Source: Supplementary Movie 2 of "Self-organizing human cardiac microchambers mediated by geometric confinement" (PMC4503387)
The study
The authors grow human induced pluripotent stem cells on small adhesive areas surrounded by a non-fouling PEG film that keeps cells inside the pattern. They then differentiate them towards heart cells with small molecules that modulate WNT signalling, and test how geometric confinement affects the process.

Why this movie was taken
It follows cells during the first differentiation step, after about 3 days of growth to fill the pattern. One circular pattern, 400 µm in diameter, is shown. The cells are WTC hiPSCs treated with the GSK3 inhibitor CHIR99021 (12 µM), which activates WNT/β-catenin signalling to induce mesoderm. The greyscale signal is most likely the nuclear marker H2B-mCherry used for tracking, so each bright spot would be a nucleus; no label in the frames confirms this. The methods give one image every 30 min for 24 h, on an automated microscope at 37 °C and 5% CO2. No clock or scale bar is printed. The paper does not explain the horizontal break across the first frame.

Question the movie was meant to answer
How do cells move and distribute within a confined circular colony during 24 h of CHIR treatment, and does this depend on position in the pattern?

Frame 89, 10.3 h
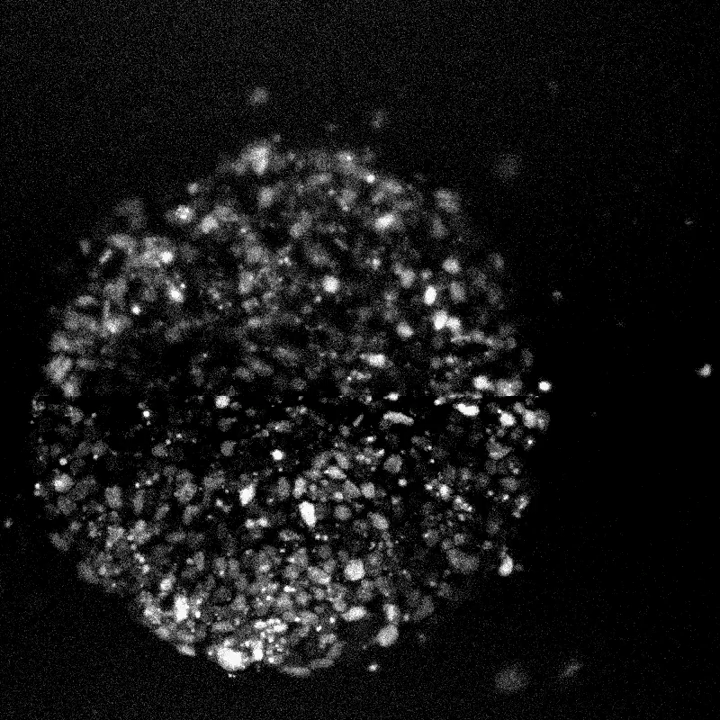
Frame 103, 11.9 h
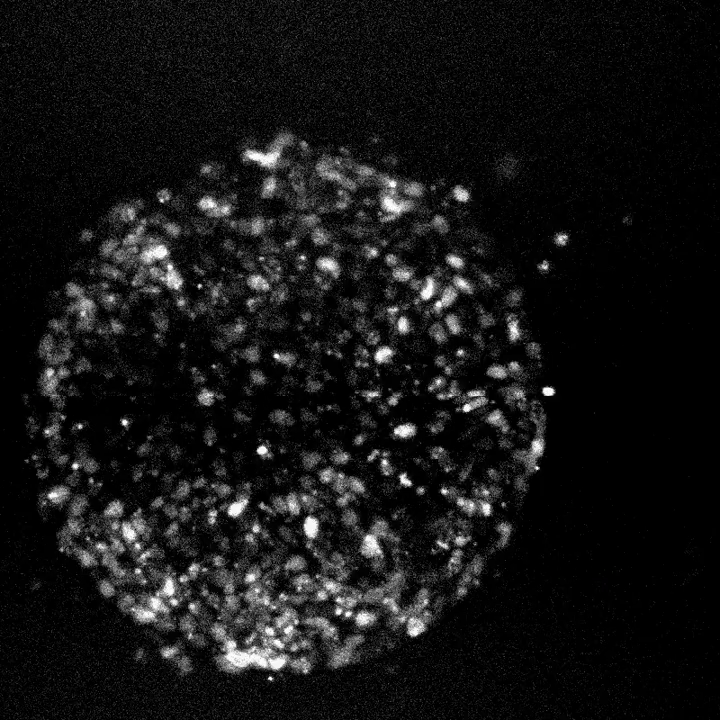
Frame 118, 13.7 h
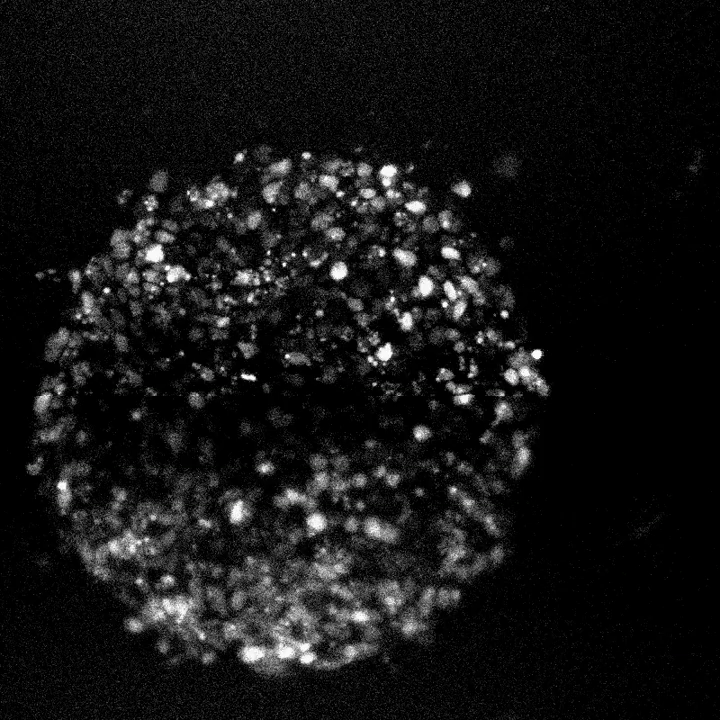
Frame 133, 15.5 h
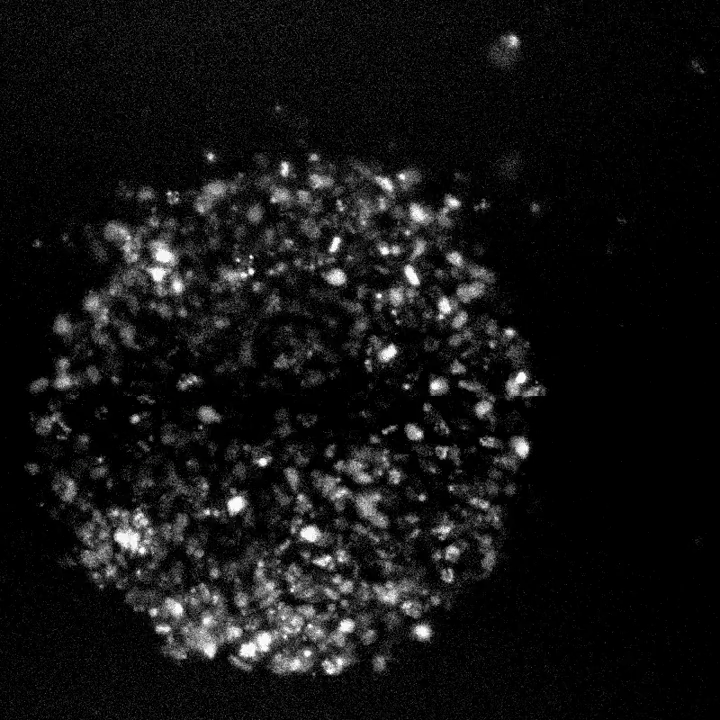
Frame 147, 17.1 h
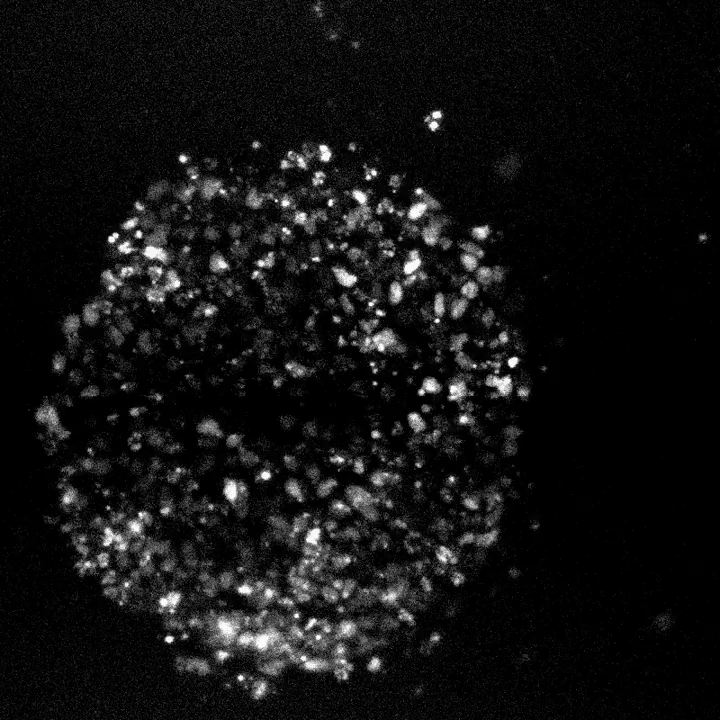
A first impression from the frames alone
An unusually large nucleus moves inward against the outward flow, then appears to enter a prolonged mitosis. Comparing the close-ups, one large, fairly bright nucleus sits in place until about 10.3 h. It then moves steadily toward the centre by roughly 40 µm up to 17.1 h (my estimate, scaled from the 400 µm disc), while most neighbours drift outward or stay put. At 14.3 to 15.0 h it is much larger than surrounding nuclei. At 17.8 h a horseshoe of bright chromatin occupies its place, as in prometaphase, and a compact bar or block is there from 18.5 to 19.4 h. My notes treated the inward mover, the large nucleus and the slowly compacting chromatin as separate things; they may be one cell. If so, a cell with perhaps doubled DNA migrated inward and then stalled in mitosis. GSK3 inhibition is known from other cells to disturb spindle and chromosome alignment, so delayed mitosis under CHIR is plausible. Focus changes leave gaps in the track, and the final block could also be a dying cell.

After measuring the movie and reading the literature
Inward-moving bright nucleus; "giant" is two nuclei overlapping
In a disc of stem cells being turned toward heart fate, one bright nucleus moved about 45 µm inward while most cells drifted outward; the "giant nucleus" seen on the way was two nuclei overlapping, and whether it then stalled in division or was dying cannot be told from one cell.

What cannot be tested comes first. There is no untreated movie, no DNA stain and no sampling finer than about half an hour: the file's 210 frames are 43 images repeated. All that follows about the mover is one cell.

The inward journey is real. A tracker that must agree forwards and backwards recovers the nucleus and ranks it the most inward of 68 completed tracks from 10.3 to 14.3 h, at -30 pixels against a median of +5.9; with earlier starts it ranks second of 58 and of 49. If the later horseshoe is the same cell, the whole path is about 45 µm. The source paper already classes many cells as random movers, and hiPSC mesendoderm in CHIR plus activin moves randomly elsewhere, so one strong inward mover is uncommon but not unexpected.

The giant nucleus is best read as two. A dimmer nucleus stood in the path, merged with the mover in projection, and is seen apart from the horseshoe at 17.7 h. Signals roughly add: 36-50 plus 23 thousand before, 60-66 merged, 38 plus 20 after. One image, at 15.0 h, would on its own pass as one nucleus.

The mover is nonetheless large: 1.45-1.9 times the median area and 2.15-2.7 times the median signal, matched by up to a tenth of nuclei. The condensed chromatin that follows, a horseshoe, two bars and a block on four successive images, has about twice the signal and area of ordinary plates. That comparison is biased, because the plates were picked for being thin. On duration, 10 of 12 comparison events lasted one or two images, one lasted three and one, of ordinary signal, four or more. A wider scan found other bright crescents that persist, some probably dying. No anaphase or daughters were found, and the signal loss at disappearance depends on the radius measured.

So doubled DNA and delayed mitosis stay possible, while a bright reporter or a dying cell explains it about as well. An effect of CHIR is untested.

The nearest known work is PMC1976608: CHIR99021 lengthens mitosis in DLD-1 cells, mean 43.9 against 25.4 min, up to 214 min. hPSC mitosis normally takes about 29 min. Against the proposed mechanism, tetraploid HAP1 cells divide at normal speed undrugged, GSK3 loss can weaken the checkpoint, and CHIR rescues segregation errors in hiPSCs. What remains new is one possible example in a confined, differentiating colony. The source text, Figs 1-2 and Supplementary Figs 4, 7, 8 and 10 do not report it.

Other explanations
1. High H2B-mCherry expression with normal DNA. For: up to 10% of segmented nuclei are as bright; saturation and glare inflate area; comparison plates were chosen thin. Against: interphase area is also 1.45-1.9x median. About 40%.
2. Dying cell, with or without mitotic arrest first: the bar and square block are pyknotic. For: no daughters, abrupt loss, much debris, other long-lived bright crescents. Against: horseshoe then bar is the expected mitotic order. About 40%.
3. The horseshoe is another nucleus, not A. For: identity is not continuous through u26-u30. Against: B remains in interphase at u31, u33, u34. About 25%.
4. One truly giant nucleus at u26. For: smooth outline. Against: two nuclei before and after. About 10%.
5. Normal division with unlucky timing and focus: u34 is early anaphase and daughters left the plane. For: the u32 image is out of focus. Against: at least 1.5 h since the horseshoe. About 15%.
These overlap and do not sum to 1.

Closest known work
Nearest: PMC1976608 (opened by keyword). GSK-3 inhibitors including CHIR99021 at 10 µM; DLD-1 cells took 43.9 min with CHIR (n=187, range 20-214) against 25.4 in controls, with delayed chromosome alignment. Same: inhibitor, near-equal dose, H2B imaging, occasional delay of hours. Differs: cancer line, fine time sampling, controls. Left as new here: one possible case in a confined, differentiating hiPSC colony, in a nucleus that had moved inward; no mechanism.

PMC6411485 (opened): H2B-mCherry hPSC mitosis about 29 min in 73 cells, over 30% abnormal; nocodazole-arrested cells die. Same cell type and marker; no CHIR.
PMC6130871 (opened): hiPSC mesendoderm in 12 µM CHIR plus activin migrates randomly. Makes occasional inward movers expected; no mitosis or ploidy.
PMC10257419 (opened): tetraploid HAP1 cells have normal mitotic time (30 versus 34 min) without drug, longer delay than diploids under CENP-E inhibition. Counts against doubled DNA alone causing delay.
PMC5369993 (opened): tetraploid sarcoma clones move more, similar mitotic duration.
PMC6155330 (opened): GSK3 supports the mitotic checkpoint; losing it shortens arrest in taxol, the opposite direction.
PMC11350214 (opened): CHIR rescues DKK1-induced missegregation in hiPSCs, also against a simple harm.
PMC10418648 (opened): keyword search gave no match for tetraploid, polyploid, GSK3 or CHIR.
PMC4062835 (not opened): CHIR vendor affects aneuploidy in rat ES cells.
PMC10620154 (not opened): imaging light can prolong mitosis.

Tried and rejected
Single giant nucleus: rejected on B's presence before and after and additive signal, although u26 alone looks like one nucleus. Fixed-aperture totals of A+B: contaminated, indecisive. Block-matching flow: noisy at this time step, used for sign only. First tracker: lost A; replaced by a forward-backward tracker that recovers A. Automatic bright-bar finder: 471 hits mixing debris and interphase nuclei, durations unused. Thin-plate gallery: usable for duration (12 events) but biased for size. Shape-relaxed scan: 38 events, many of them not mitoses, which weakens rather than strengthens the specificity of the long-lived horseshoe. Defocus as the source of doubled signal: blurring ordinary plates does not double their signal, though it does widen their area (e.g. 98 to 193 px in one plate), so area in unsharp images is unreliable. u36 bar as the same mitosis: unlikely.

